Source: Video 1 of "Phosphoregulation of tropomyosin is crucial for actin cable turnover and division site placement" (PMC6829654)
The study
The authors ask whether phosphorylation regulates Cdc8, the only tropomyosin of Schizosaccharomyces pombe, which binds actin filaments. They focus on serine 125 and the kinase Pom1, using yeast mutants and purified proteins.

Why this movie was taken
It is a cell-free TIRF microscopy assay on passivated glass. Rabbit skeletal muscle actin filaments (Alexa Fluor 488, shown magenta) were pre-coated with purified Cdc8 (Atto dye, shown cyan; the legend says Atto555, the methods Atto-565). Pom1 and ATP were added at t = 0. Three panels: left, wild-type Cdc8 + active Pom1(WT); centre, wild-type Cdc8 + kinase-dead Pom1(KD); right, Cdc8-S125A, which cannot be phosphorylated at residue 125, + Pom1(WT). Scale bars 5 µm. The legend gives 2 s per frame, but each panel has its own printed clock, all starting at 0 s and reading 54, 580 and 130 s (left to right) in the last frame, so times should be read per panel.

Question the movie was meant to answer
What happens, if anything, to the Cdc8 and actin signals on the filaments over time in each condition?

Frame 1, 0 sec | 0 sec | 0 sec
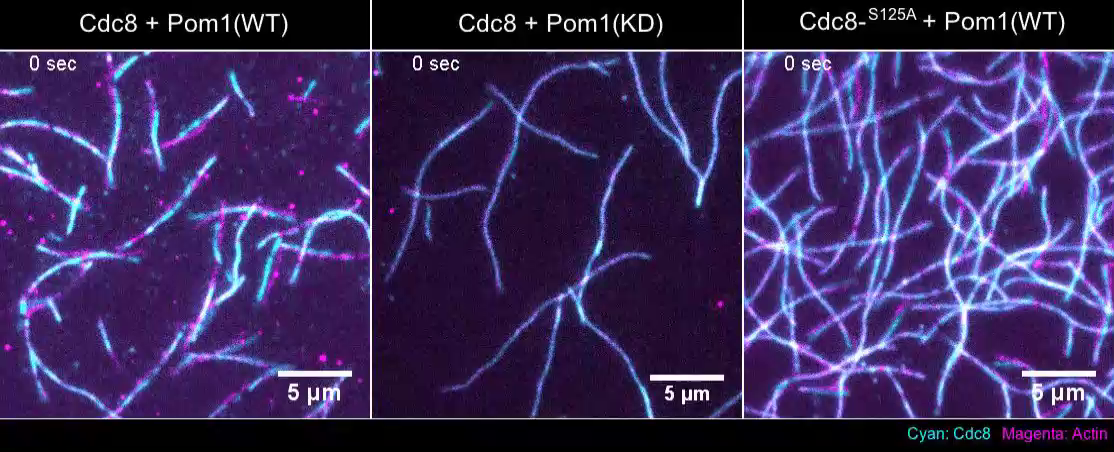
Cdc8 is a coiled-coil dimer that binds actin weakly on its own, but it joins end to end with its neighbours into a cable along the filament, so binding is highly cooperative (PMC5404920). In fission yeast, such cables are known to stabilise the actin of polarity cables and the cytokinetic ring and to control access by cofilin and myosin. Here the system is reduced to muscle actin, Cdc8, Pom1 and ATP. If Pom1 phosphorylates serine 125 and this weakens Cdc8's hold, Cdc8 should leave while actin remains. Kinase-dead Pom1 tests whether catalysis is needed, and S125A tests whether that residue is the target.

At time zero all three sets of filaments carry Cdc8, so S125A still binds actin. With kinase-dead Pom1, and on the denser S125A network, the two signals overlap along nearly all of each filament. With active Pom1, Cdc8 covers roughly nine-tenths of the visible actin, interrupted by short stretches where actin dominates, as expected of cooperative cables with a few gaps between them. Those gaps may be incomplete coating or very early loss; one frame cannot tell, and slight filament movement between channels could mimic some of them. Because starting coverage and filament density differ, each condition is best compared with its own start.

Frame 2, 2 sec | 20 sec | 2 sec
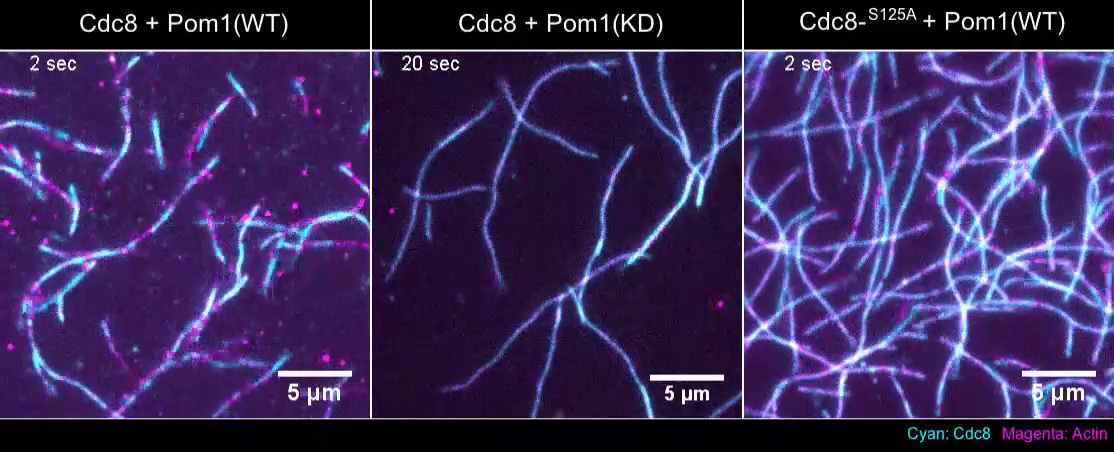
Kinase-dead Pom1 leaves Cdc8 bound: after 20 s, the filaments that were there from the start still carry overlapping Cdc8 and actin signal along their length. A further long structure, bright with both proteins, now lies beside the forked group. It most likely settled from solution into the TIRF field already coated. Growth is unlikely, since several micrometres in 20 s would need a large pool of free actin. Its brightness suggests two or more filaments side by side, and its fringed edges fit movement between channel exposures. If so, Cdc8 also stays on filaments that were floating free beside the inactive kinase.

The other two reactions are only 2 s old, yet with active Pom1 the Cdc8 signal along actin is already about a tenth lower than at 0 s, against about 2% for S125A. Cdc8 has therefore probably begun to leave, although the actin signal also dips by about 6% as filaments sway, so part of the drop is movement. Most Cdc8 runs and gaps keep their places. S125A coating is unchanged.

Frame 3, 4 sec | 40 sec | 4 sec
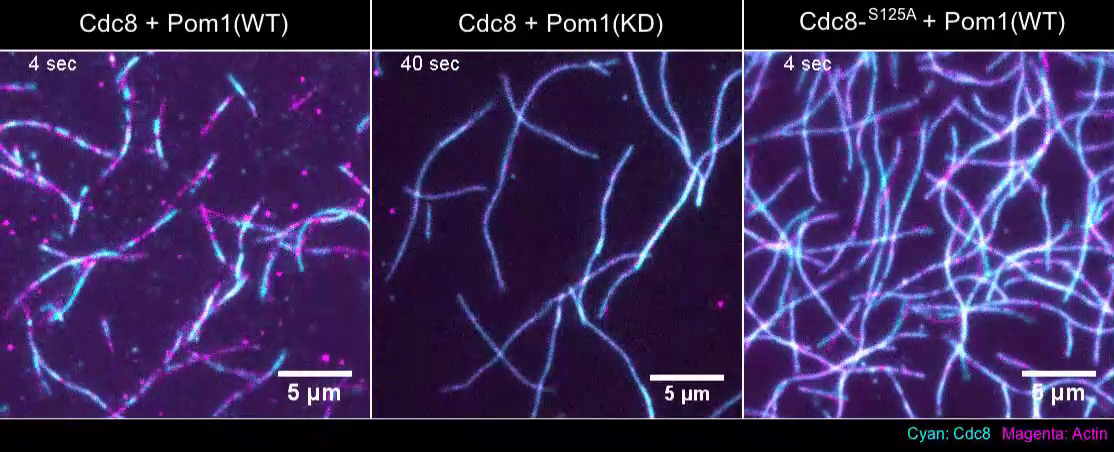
With active Pom1, Cdc8 is coming off the filaments: its signal along actin has fallen by about a fifth since 0 s, while S125A's has barely changed. Actin-only stretches now interrupt several Cdc8 runs that looked more continuous 2 s earlier, while the actin beneath persists. A filament low in this field and another near its centre now show mainly actin. Loss in segments suits a cooperative cable: once a few dimers leave, their neighbours lose end-to-end contacts and detach more easily. Sway between channel exposures still blurs which individual gaps are new. The long diagonal filament now appears as two offset pieces. It may have broken, or two overlapping filaments may have slid apart.

Cdc8 remains along the filaments with kinase-dead Pom1 at 40 s. Another coated filament has appeared across the lower group. The recently landed structure lies flatter and sharper and now shows a thinner, coated continuation of about 4 µm, which fits one filament of the group settling further onto the glass. S125A coating is unchanged at 4 s, the fairer time match to active Pom1.

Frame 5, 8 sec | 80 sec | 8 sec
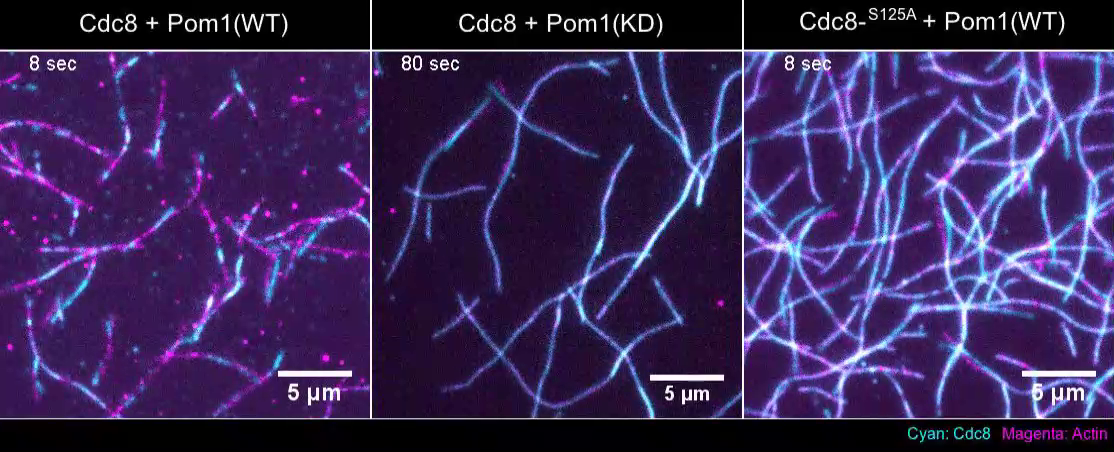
Active Pom1 is now clearly stripping Cdc8 from actin. By 8 s the Cdc8 signal along actin is down by about 40% from the start, and filaments that carried long Cdc8 runs at 4 s, such as the arc at the upper left, are mostly bare actin with short Cdc8 remnants. The actin beneath keeps its course, so this is detachment of Cdc8 rather than filament disassembly. Some runs, including those on the brightest central filament, hold on longer, perhaps because they are more continuous or lie on bundled filaments. The upper piece of the long diagonal filament now bends almost upright where it meets the lower piece, so two pieces remain likelier than one filament blurred by movement.

S125A stays bound at the same 8 s and frame interval, which argues against simple bleaching and suggests that Pom1 acts through serine 125. Its denser network remains a caveat. Wild-type Cdc8 also stays on actin with kinase-dead Pom1 at 80 s, so loss appears to need catalysis. There, more coated filament, including a sharply bent stretch, has probably settled into the TIRF field.

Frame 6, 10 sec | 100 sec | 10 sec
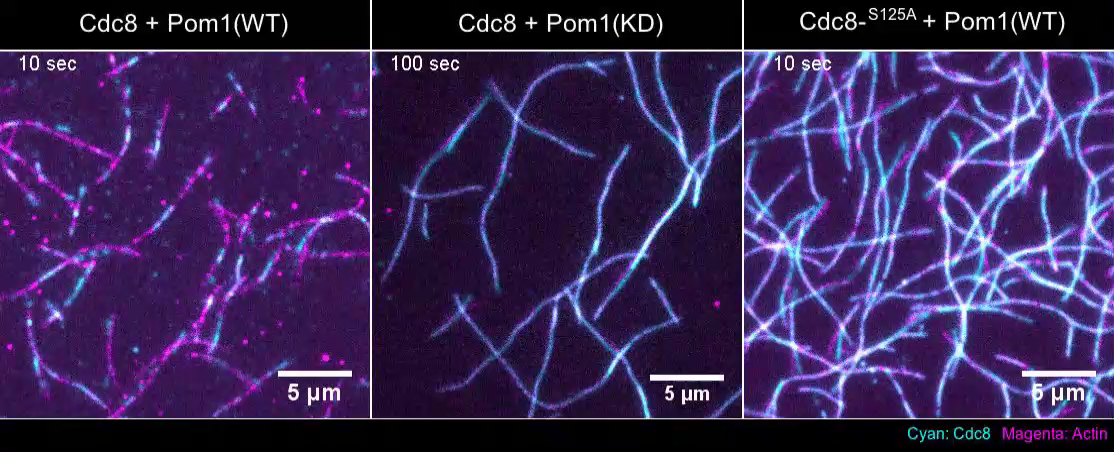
Active Pom1 continues to remove Cdc8 at an undiminished pace, with about a quarter of the remaining filament-bound signal going in these 2 s, as in the steps before. On the short filament low in the field, the Cdc8 patch at the lower end has faded while actin remains, and the coated tip of the curved filament to its right is also dimmer. The surviving runs are shorter or weaker but keep roughly the same places on their filaments, so Cdc8 is probably detaching rather than sliding along actin. A steady fractional loss that began without visible delay suits a reaction limited by phosphorylation or by release of each dimer, rather than one that waits for a trigger.

The bright central group has opened into two filaments, each carrying its own Cdc8 remnants. This supports the idea that some of its brightness came from overlap, so it is weaker evidence for unusually stable cables. Loss of Cdc8 might loosen contacts or stiffness, but these filaments already swayed at 2 s, and weak surface attachment would explain the movement too.

Cdc8 coating is essentially unchanged with kinase-dead Pom1 at 100 s, and on S125A filaments at the matched 10 s, so serine 125 phosphorylation remains the best explanation.

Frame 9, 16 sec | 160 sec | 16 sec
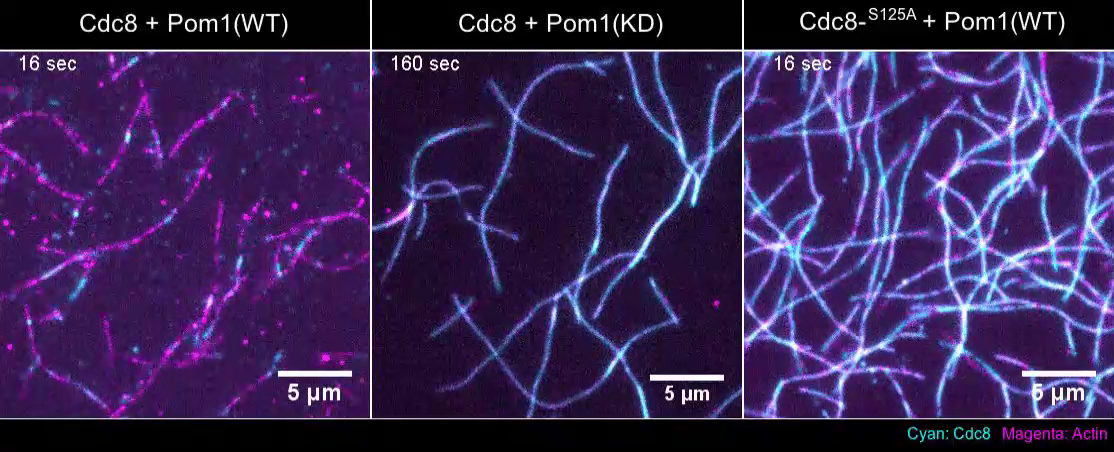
Active Pom1 has now left most actin with only short Cdc8 remnants. Between 10 and 16 s, the curved filament at the right of its field lost most of the Cdc8 along its arch, while the actin kept its course. On the central filament, a Cdc8 run has shrunk to a shorter patch in nearly the same place. This fits dimers leaving from exposed cable ends, where they have only one neighbour, although loss within runs is not excluded. No phosphatase was listed, so released phospho-Cdc8 probably cannot recover and recoat the gaps. Other filaments have swung flat against the glass, mostly bare.

With kinase-dead Pom1, established filaments remain coated at 160 s. A bright filament that settled beside the left-hand crossing has an actin-rich stretch; it arrived that way, so this is uneven coating or overlap rather than stripping. S125A coating still persists at the matched 16 s, strengthening the case for serine 125.

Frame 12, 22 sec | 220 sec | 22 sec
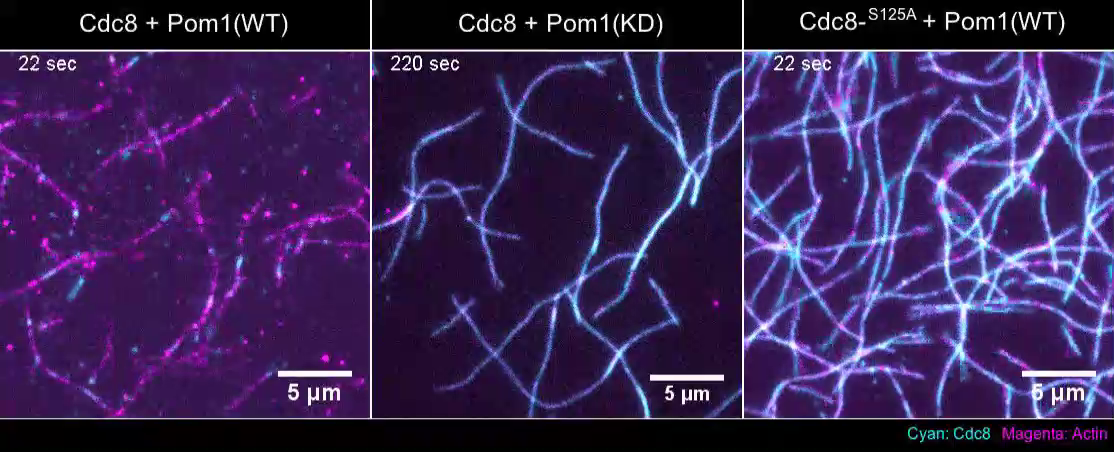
Active Pom1 has stripped most of the Cdc8, and loss now continues from the remnants. The run low on the long diagonal filament shortens to about half its length at 16 s and weakens, while actin persists. The bright patch on the left arm of the inverted V dims sharply between 18 and 20 s, but that arm is swinging and its actin dims at the same spot, so lifting may account for part of the change. A few patches barely change, including one near the tip of the left-hand filament. They may have more intact end-to-end contacts, less phosphorylation or unusual attachment to glass. A short Cdc8-rich rod, about 1.9 µm long, also persists with little actin signal. It is what is left of a longer run seen on a side filament at 8 s, so it is probably a surviving cable rather than debris stuck to the glass.

The long diagonal filament also comes apart lower down, into two offset, overlapping pieces at 18 and 20 s, and then realigns. It is probably two or more filaments, or one already broken.

Coating is essentially unchanged with kinase-dead Pom1 at 220 s and on S125A at the matched 22 s.

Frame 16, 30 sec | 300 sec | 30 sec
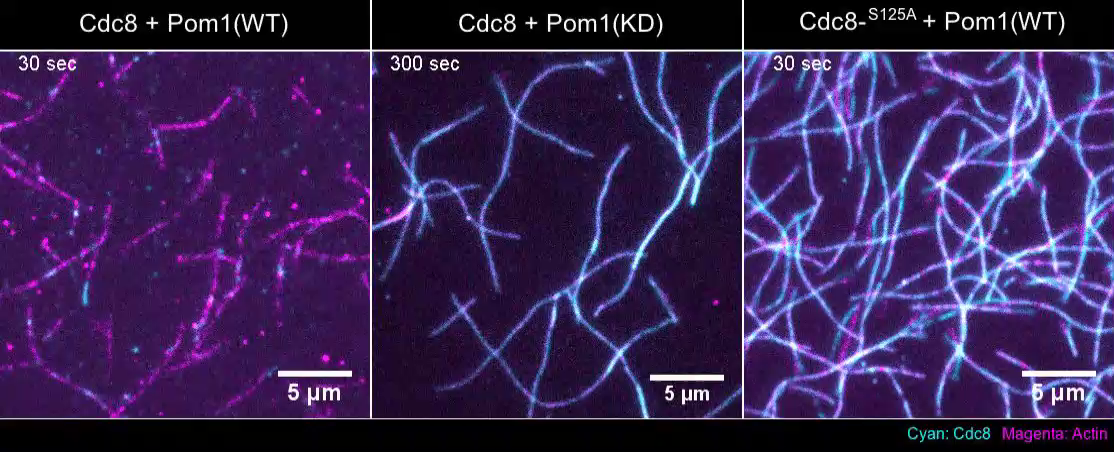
Active Pom1 has little Cdc8 left to remove, so loss is slowing, and the nearly bare actin is moving and separating. The run on the low diagonal filament shortens from its lower side to about 0.8 µm while its middle stays equally bright, as expected if dimers leave from an exposed cable end. The patch on the steep filament near the centre instead dims a little in place, so loss within runs probably happens too. The remnant near the left-hand filament's tip still holds.

The upper diagonal line that formed by 22 to 24 s parts at 26 s. Its halves were two separate filaments at 16 s that had come to lie end to end, so this is not breakage; the right-hand one keeps its full length and swings about its upper end. The low diagonal joins up and parts again, ending with its left piece curled upward, so it is most likely two pieces. Less actin is now visible than at the start, by a quarter to a third in length, mainly because filaments swing out of the TIRF layer or dim, though some actin may truly have been lost.

The Cdc8-rich rod now pivots and trails faint actin, so it is a persistent cable on a tethered filament.

Coating persists on S125A at the matched 30 s and with kinase-dead Pom1 at 300 s, where another coated filament has settled at the left-hand crossing.

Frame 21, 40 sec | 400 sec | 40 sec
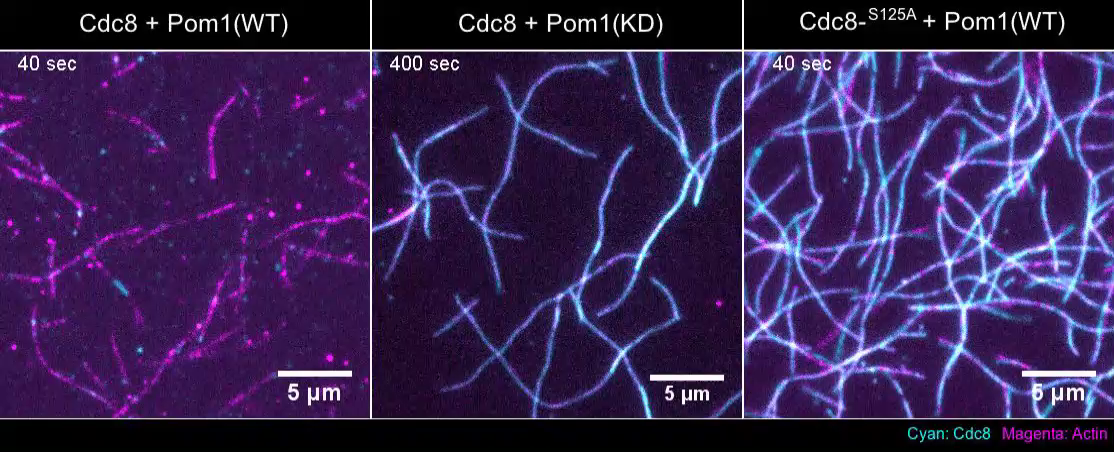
With active Pom1, stripping has nearly run its course: between 30 and 40 s the remaining Cdc8 on the low diagonal filament loses roughly half its signal, while most other actin was already bare. The compact remnant near the left-hand filament's tip persists almost undimmed, so a small fraction resists removal, perhaps through incomplete phosphorylation or unusual attachment. Its steadiness in this same field also shows that bleaching is slow.

The Cdc8-rich rod pivots again, now with faint actin leading into it from above and continuing below, and it shortens slightly to about 1.5 µm. This supports a persistent cable on a mobile filament, although the weak actin signal within the rod remains unexplained.

The curled piece of the low diagonal swings down beside its partner, but their ends stay offset, so they overlap rather than rejoin. The upper right-hand filament, still anchored by its upper end, swings until its free part is nearly upright. Actin therefore remains filamentous after losing Cdc8, with no clear sign of progressive shortening over these seconds.

S125A at the matched 40 s and wild-type Cdc8 with kinase-dead Pom1 at 400 s remain coated despite slight filament movement.

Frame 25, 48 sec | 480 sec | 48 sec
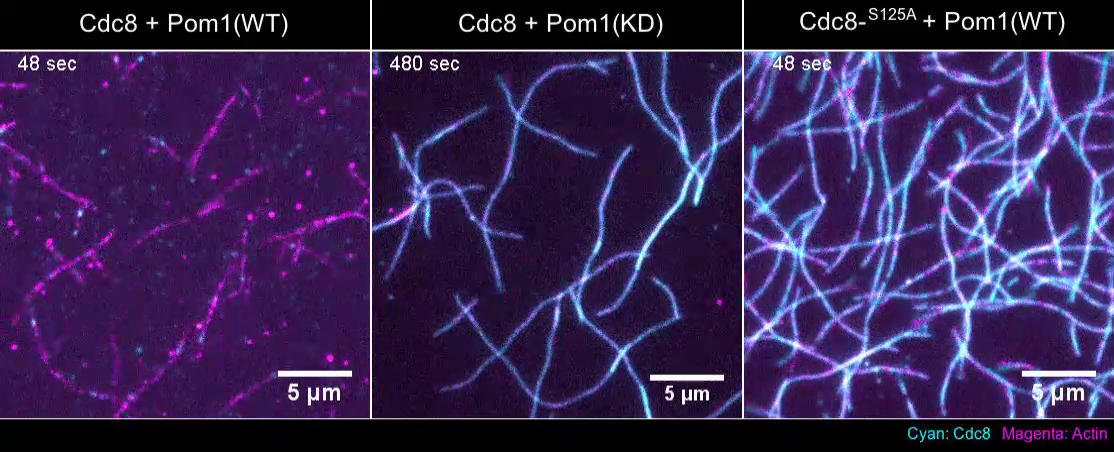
With active Pom1, the system is close to its endpoint: almost bare actin filaments stay on the glass with only traces of Cdc8. The Cdc8-rich rod remains visible until 46 s and is gone at 48 s. Earlier cables faded or shortened in place over several seconds, so this abrupt disappearance more likely means that its tethered filament left the thin TIRF layer, although rapid release of the last dimers is possible. The compact remnant near the left-hand filament's tip still holds.

The bare actin keeps moving. On the diagonal filament left of centre, the two pieces that overlapped at 40 s lie apart from 42 s as the left one's loose tip draws away, and its other end now curves down toward the arc below it. This is sway of pieces that were already separate, rather than a fresh break. Some filaments dim and return as they move, which argues against depolymerisation there, but others have not come back, and the visible actin length is about a third below its start.

S125A at the matched 48 s stays coated; its fringed, mobile ends show no net loss. Kinase-dead Pom1 still leaves wild-type Cdc8 bound at 480 s, ten times longer.

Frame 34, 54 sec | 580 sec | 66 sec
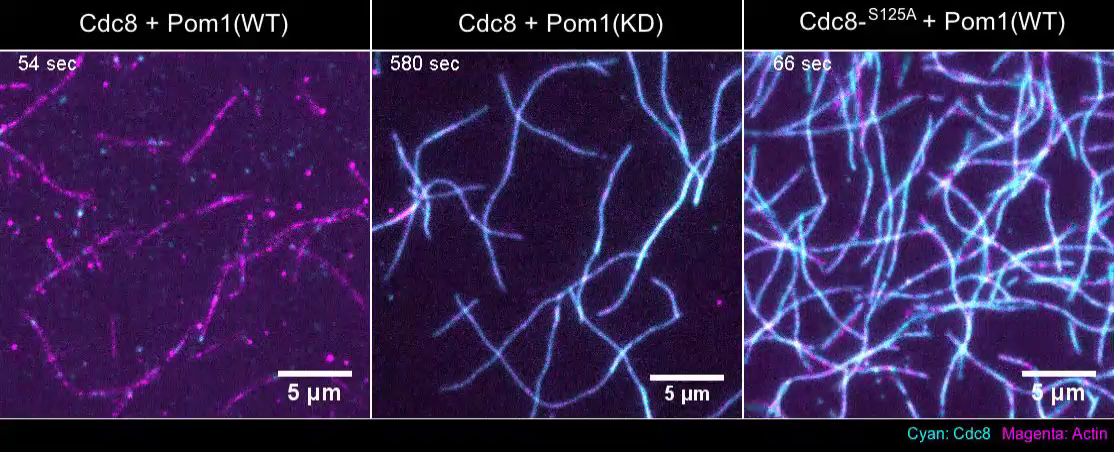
Without serine 125 to phosphorylate, Cdc8 holds on beyond the time active Pom1 needed to strip wild type. S125A filaments are coated at the matched 54 s and still at 66 s, although their free ends sweep around. One filament near the middle of this network, whose upper end lay against a neighbour just below a crossing, swings away from it between 50 and 54 s and afterwards sweeps from side to side while remaining coated. That end was already loose in the first seconds, so this is a contact lost rather than a break. Its tip alternates between Cdc8-rich and actin-rich, as expected of movement between channel exposures. Because contacts part with Cdc8 bound, Cdc8 loss is not needed to drive filaments apart.

The active-Pom1 record ends at 54 s with nearly bare actin, the compact remnant still present, and between a third and a half of the starting actin length no longer visible. The Cdc8-rich rod returns at 50 and 52 s in almost its former place and brightness, so its absence at 48 s was movement out of the TIRF layer rather than release. Kinase-dead Pom1 leaves coating intact to its last recorded point, 580 s. Both panels then hold still, so they add no later evidence.

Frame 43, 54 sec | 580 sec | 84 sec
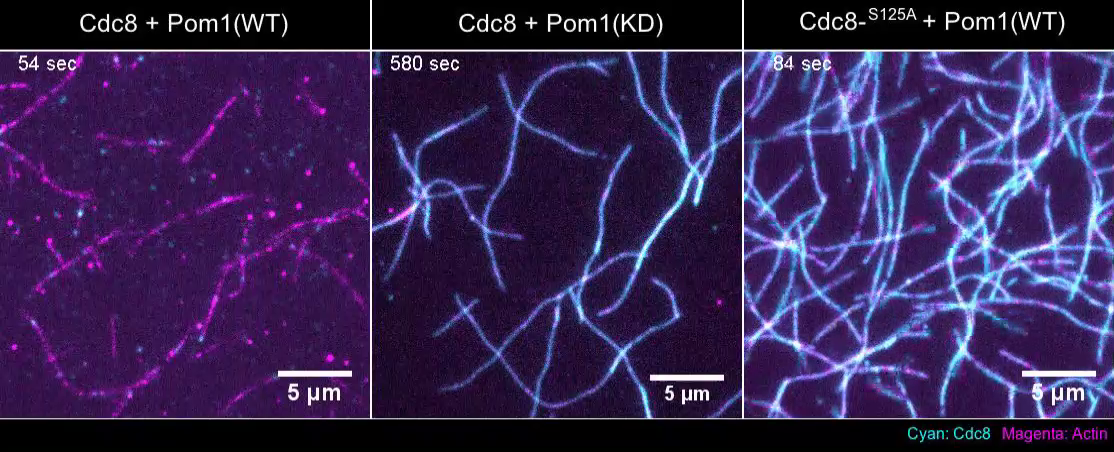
S125A Cdc8 stays on actin at 84 s, 30 s beyond the point where active Pom1 had left wild-type Cdc8 as traces, and there is still no sign of a delayed loss. Steady coating need not mean that each dimer stays put: dimers could leave and be replaced from any free Cdc8 in solution, and this assay would not show that exchange. It does show that, without serine 125, Pom1 does not shift the balance toward detachment.

The filament freed near the middle of the network pivots about its lower attachment. Its loose end leans left at 68 s, stands upright at 72 s, leans left again at 76 s, returns upright by 78 to 80 s and bends right by 84 s. Such reversals suggest thermal bending rather than motor-driven movement, and no motor was listed. It passes near its old crossing without staying, keeps roughly its length and remains coated. The other two panels are held at their last frames.

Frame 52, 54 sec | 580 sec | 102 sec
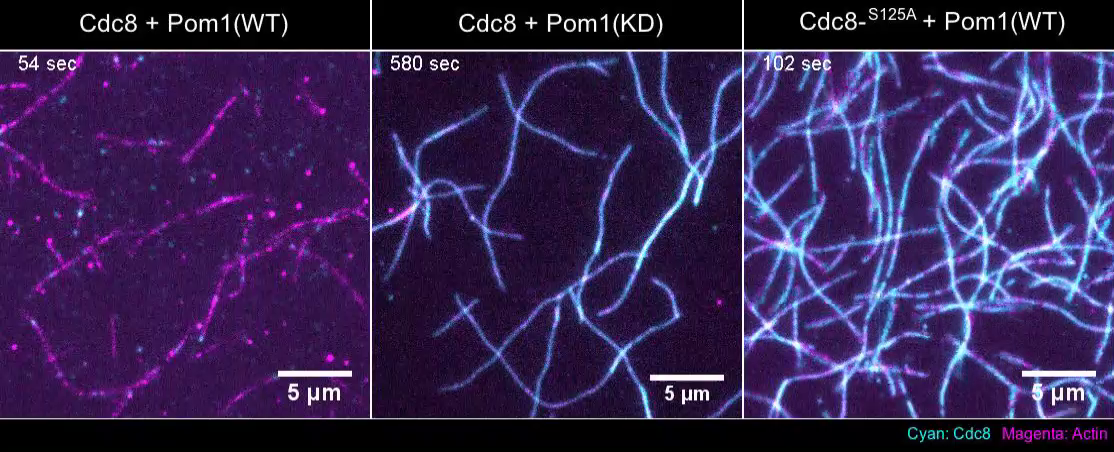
S125A Cdc8 still coats actin at 102 s, nearly twice as long as active Pom1 took to strip wild type. Imaged every 2 s or so, these filaments have had nearly twice as many exposures as the active-Pom1 set. Bleaching alone is therefore an even poorer explanation for the wild-type loss, assuming similar illumination.

The freed filament keeps reversing: it straightens by 90 s, leans left from 92 s, hooks toward a neighbour's end at 100 s and swings back upright by 102 s. Just below its base, a loose coated end swings in alongside the long horizontal filament. Contact without zipping is uncertain, because motion blurs their edges.

The long horizontal filament itself stays continuous throughout, and its right-hand stretch keeps a steady Cdc8 signal from 88 to 102 s. A well-anchored filament therefore shows no loss where movement cannot confuse the reading. The other panels remain held.

